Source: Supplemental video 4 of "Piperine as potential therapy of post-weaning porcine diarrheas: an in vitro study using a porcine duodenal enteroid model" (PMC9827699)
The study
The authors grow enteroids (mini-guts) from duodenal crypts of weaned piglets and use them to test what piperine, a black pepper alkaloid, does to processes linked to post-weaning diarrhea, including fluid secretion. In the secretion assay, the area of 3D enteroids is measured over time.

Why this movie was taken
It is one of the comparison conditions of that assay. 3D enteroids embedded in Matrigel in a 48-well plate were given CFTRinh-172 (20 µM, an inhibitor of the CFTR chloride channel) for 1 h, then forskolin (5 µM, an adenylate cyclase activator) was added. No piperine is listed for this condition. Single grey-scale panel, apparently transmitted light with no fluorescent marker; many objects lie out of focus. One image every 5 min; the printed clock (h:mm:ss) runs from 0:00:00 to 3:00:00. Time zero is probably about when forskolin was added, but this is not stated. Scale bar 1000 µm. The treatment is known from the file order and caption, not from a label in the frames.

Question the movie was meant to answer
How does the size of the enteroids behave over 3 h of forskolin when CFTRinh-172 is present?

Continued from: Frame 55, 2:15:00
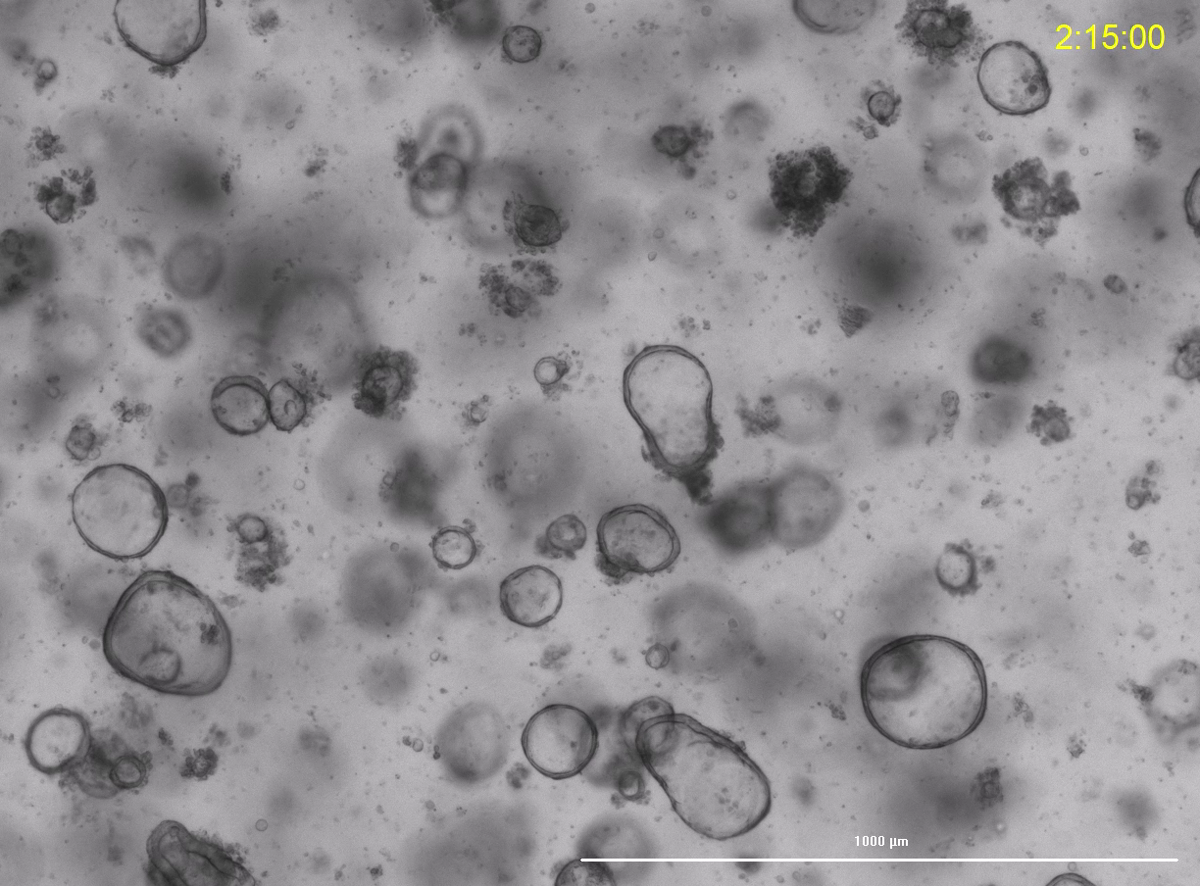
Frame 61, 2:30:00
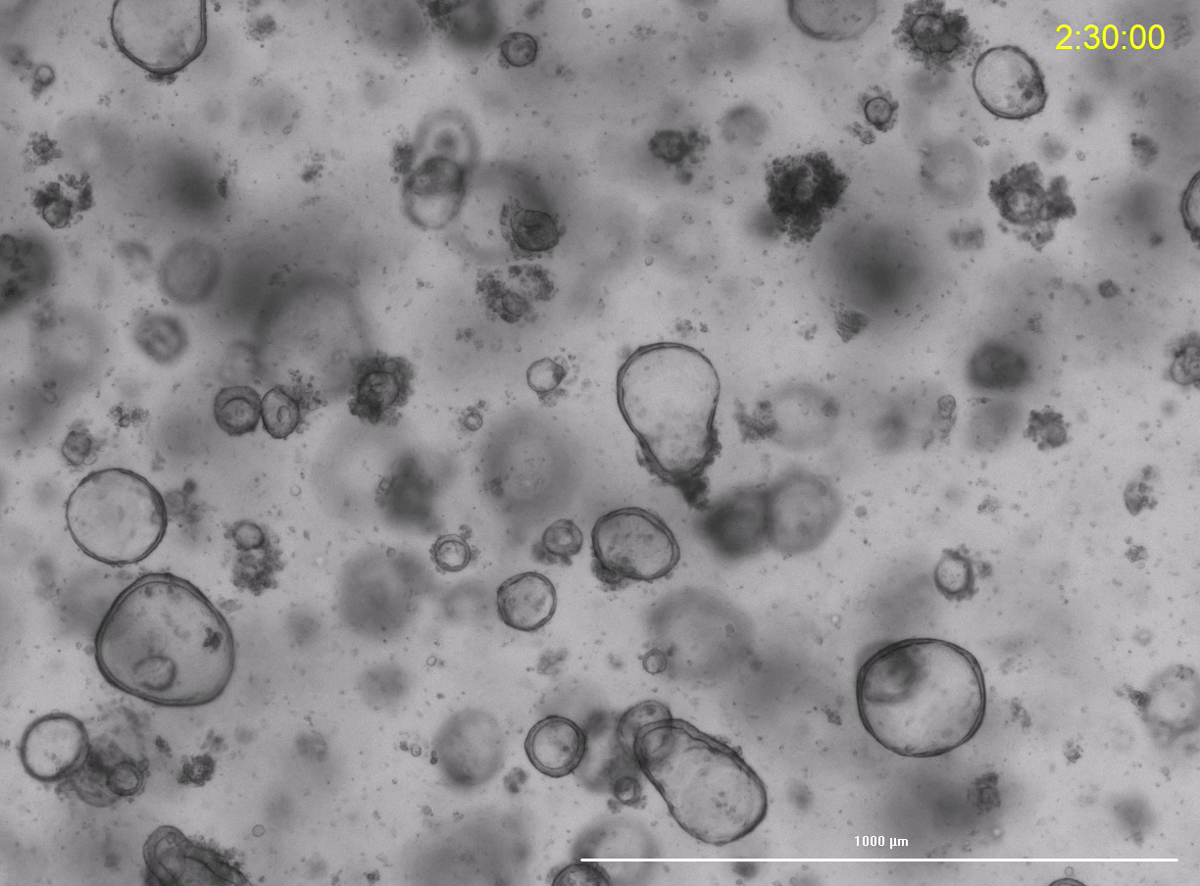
The enteroids keep secreting at two and a half hours, but leaks again cut individual sacs back abruptly. The cyst beside the elongated enteroid swells slightly by 2:20, then narrows from about 130 to 105 µm by 2:25, nearly half its volume if spherical. Its wall thickens into a heavy ring as stretched cells recoil, and it has not begun refilling by 2:30. The isolated cyst loses about a quarter of its area in the same step but already widens slightly by 2:30, so recovery time differs between sacs. The cyst paired with the angular sac drops just as sharply after 2:25, and the small debris-studded cyst shrinks too; the angular sac barely changes.

The large enteroid regains about 15% in area after its loss at 2:15, which supports resealing, though no breach is visible. The twin's upper lobe widens from about 150 to 170 µm, and the round cyst returns to about 167 µm, near its earlier failure size. Secretion therefore persists despite CFTRinh-172, by residual CFTR activity or another anion route.

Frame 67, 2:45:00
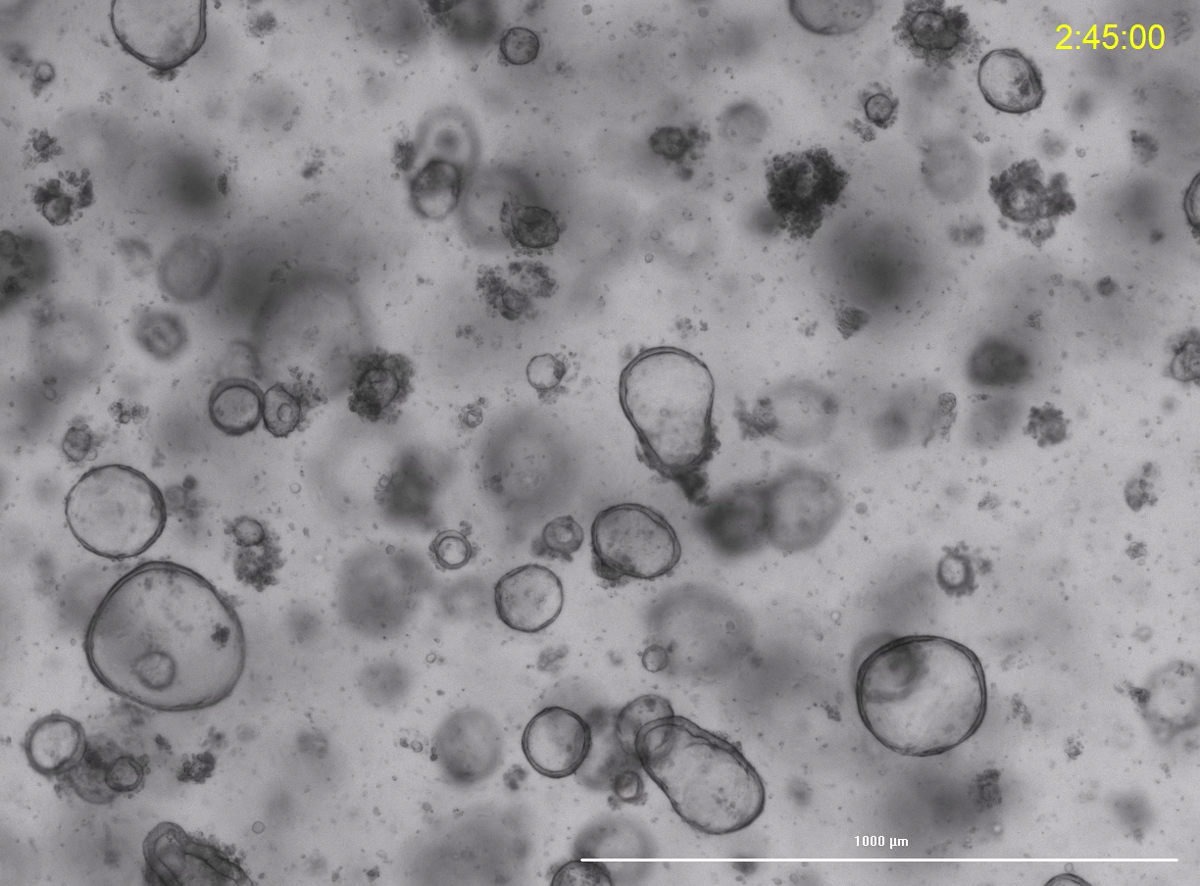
The epithelium is still secreting strongly at 2:45, most clearly in the large enteroid, which gains about 8–10% in area at each step and ends nearly 30% larger and rounder. Its growth does not slow, so the sac that lost about a quarter of its area by 2:15 must again hold fluid well. The cyst beside the elongated enteroid, the isolated cyst and the one paired with the angular sac also refill, each gaining roughly a quarter in area.

Other sacs lose fluid at different moments. By 2:35 the twin's upper lobe narrows from about 170 to 150 µm, and the cyst below the large enteroid shrinks into a thicker ring. The cyst with internal debris falls only after 2:40. The round cyst peaks near 172 µm, drops to about 160 by 2:40, then returns to its starting size, so an unchanged area can hide a leak and refill. The leaks remain inferred. Persistent refilling suggests residual CFTR activity or another anion route.

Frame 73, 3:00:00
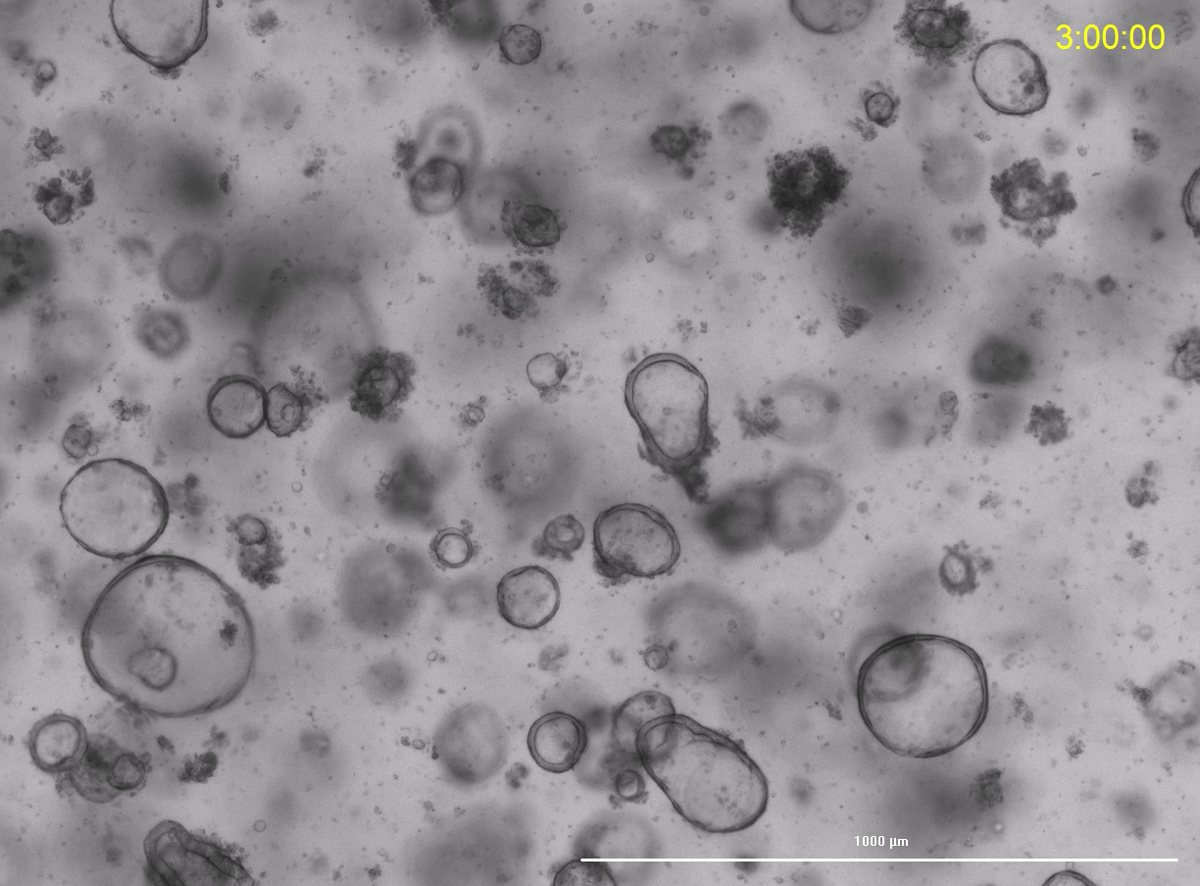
The epithelium is still secreting at three hours, and the field ends mid-cycle rather than at rest. The large enteroid gains nearly a fifth in area, reaching about 280 µm across; the cyst with internal debris gains about a third and the cyst paired with the angular sac about a fifth. The round cyst widens to about 175 µm and is now slightly oval. That is at or just above its earlier peaks, although it has also failed nearer 155 µm, so no fixed stretch limit seems to govern loss. Its growth slows in the last step.

Abrupt losses continue out of phase. The isolated cyst drops from about 113 to 95 µm by 2:50, and the cyst beside the elongated enteroid from about 116 to 91 µm by 2:55 as its wall thickens; both then refill. The twin's upper lobe swells until 2:50, then narrows over two steps, suggesting a slower leak.

Overall, the responsive sacs swell unevenly: the round cyst ends about three times its early area. CFTRinh-172 did not abolish secretion here, but how much it reduced swelling needs population measurements against forskolin alone.

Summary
Each enteroid is a sealed epithelial sac. Forskolin raises cAMP, which normally opens apical CFTR; chloride enters the lumen, sodium and water follow, and the sac inflates. Despite CFTRinh-172, responsive sacs changed little at 5 min, grew slightly by 10 min and swelled clearly by 15 min. Growth was fast to about 35 min, and the epithelium stretched into thin walls. From about 0:30–0:35 in smaller cysts, and later in the larger ones, individual sacs lost fluid, often within one 5-min step, and their walls thickened as the cells recoiled. Most of these then refilled over 10 min or more, repeatedly and out of phase, up to 3:00. Sustained secretion interrupted by tension-triggered leaks that reseal explains this best, though no breach was seen. The round cyst beside the large enteroid went from roughly 100 to 155 µm by 0:35 and, after several losses, was about 175 µm at 3:00. The large enteroid ended near 280 µm. Ragged, probably dying clusters barely changed.

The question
Enteroid size rises in many sacs despite CFTRinh-172. It climbs quickly to about 35 min, then fluctuates sac by sac, and several end well above their starting area. Compare 0:00, 0:35 and 3:00 for the net gain, and 0:35, 1:05 and 1:50 for the double-walled enteroid's loss and refill. In the study's companion movies, a few sharply focused vehicle sacs stay the same size and do not cycle. Forskolin-only sacs roughly double in median area by 0:35, about as the sacs here do, and then lose and regain fluid in the same way. With GlyH-101, another CFTR blocker, most traced sacs start later and swell more slowly. So the swelling depends on forskolin, and any slowing by CFTRinh-172 is not obvious in these sacs. These are hand-picked sacs from one well each, so they do not measure the average effect, and leaks would make average area understate secretion. The movie does not show whether CFTR carried the remaining secretion; that needs replicate wells, an inhibitor dose series and CFTR knockout enteroids.

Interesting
1. Sacs lose fluid abruptly and refill, some several times. This could be junctional opening or small tears that reseal; contraction could contribute. Bursting followed by renewed swelling has been reported in pig enteroids given a different secretagogue (PMC8235647), and forskolin-only sacs cycle too, so the inhibitor is not needed for it. I am confident of the cycling, but only moderately of the mechanism. Luminal fluorescent dextran, imaged every few seconds with and without a myosin inhibitor, would test it.

2. The twin enteroid begins as two lobes. A dark band separates its lumens and is sharpest at 0:25, then fades by 0:40; the sac is dumbbell-shaped at 1:05 and pear-shaped at 1:50 and 3:00. Pressure may be widening a narrow neck, or breaking a partition, until the lumens act as one, perhaps with lasting wall remodelling. The shape change is clear; a shared lumen is likely but unproven. Dye injected into one lobe and confocal imaging of actin would test it.

3. Neighbours respond differently: the angular sac stays small while its partner swells and cycles. It may have less CFTR, greater inhibitor sensitivity, more leak or a different cell composition. The difference is clear; its cause is a guess. Tracking single sacs, then staining CFTR, NKCC1 and differentiation markers, with inhibitor dose series and alternative-channel blockers, would separate these.

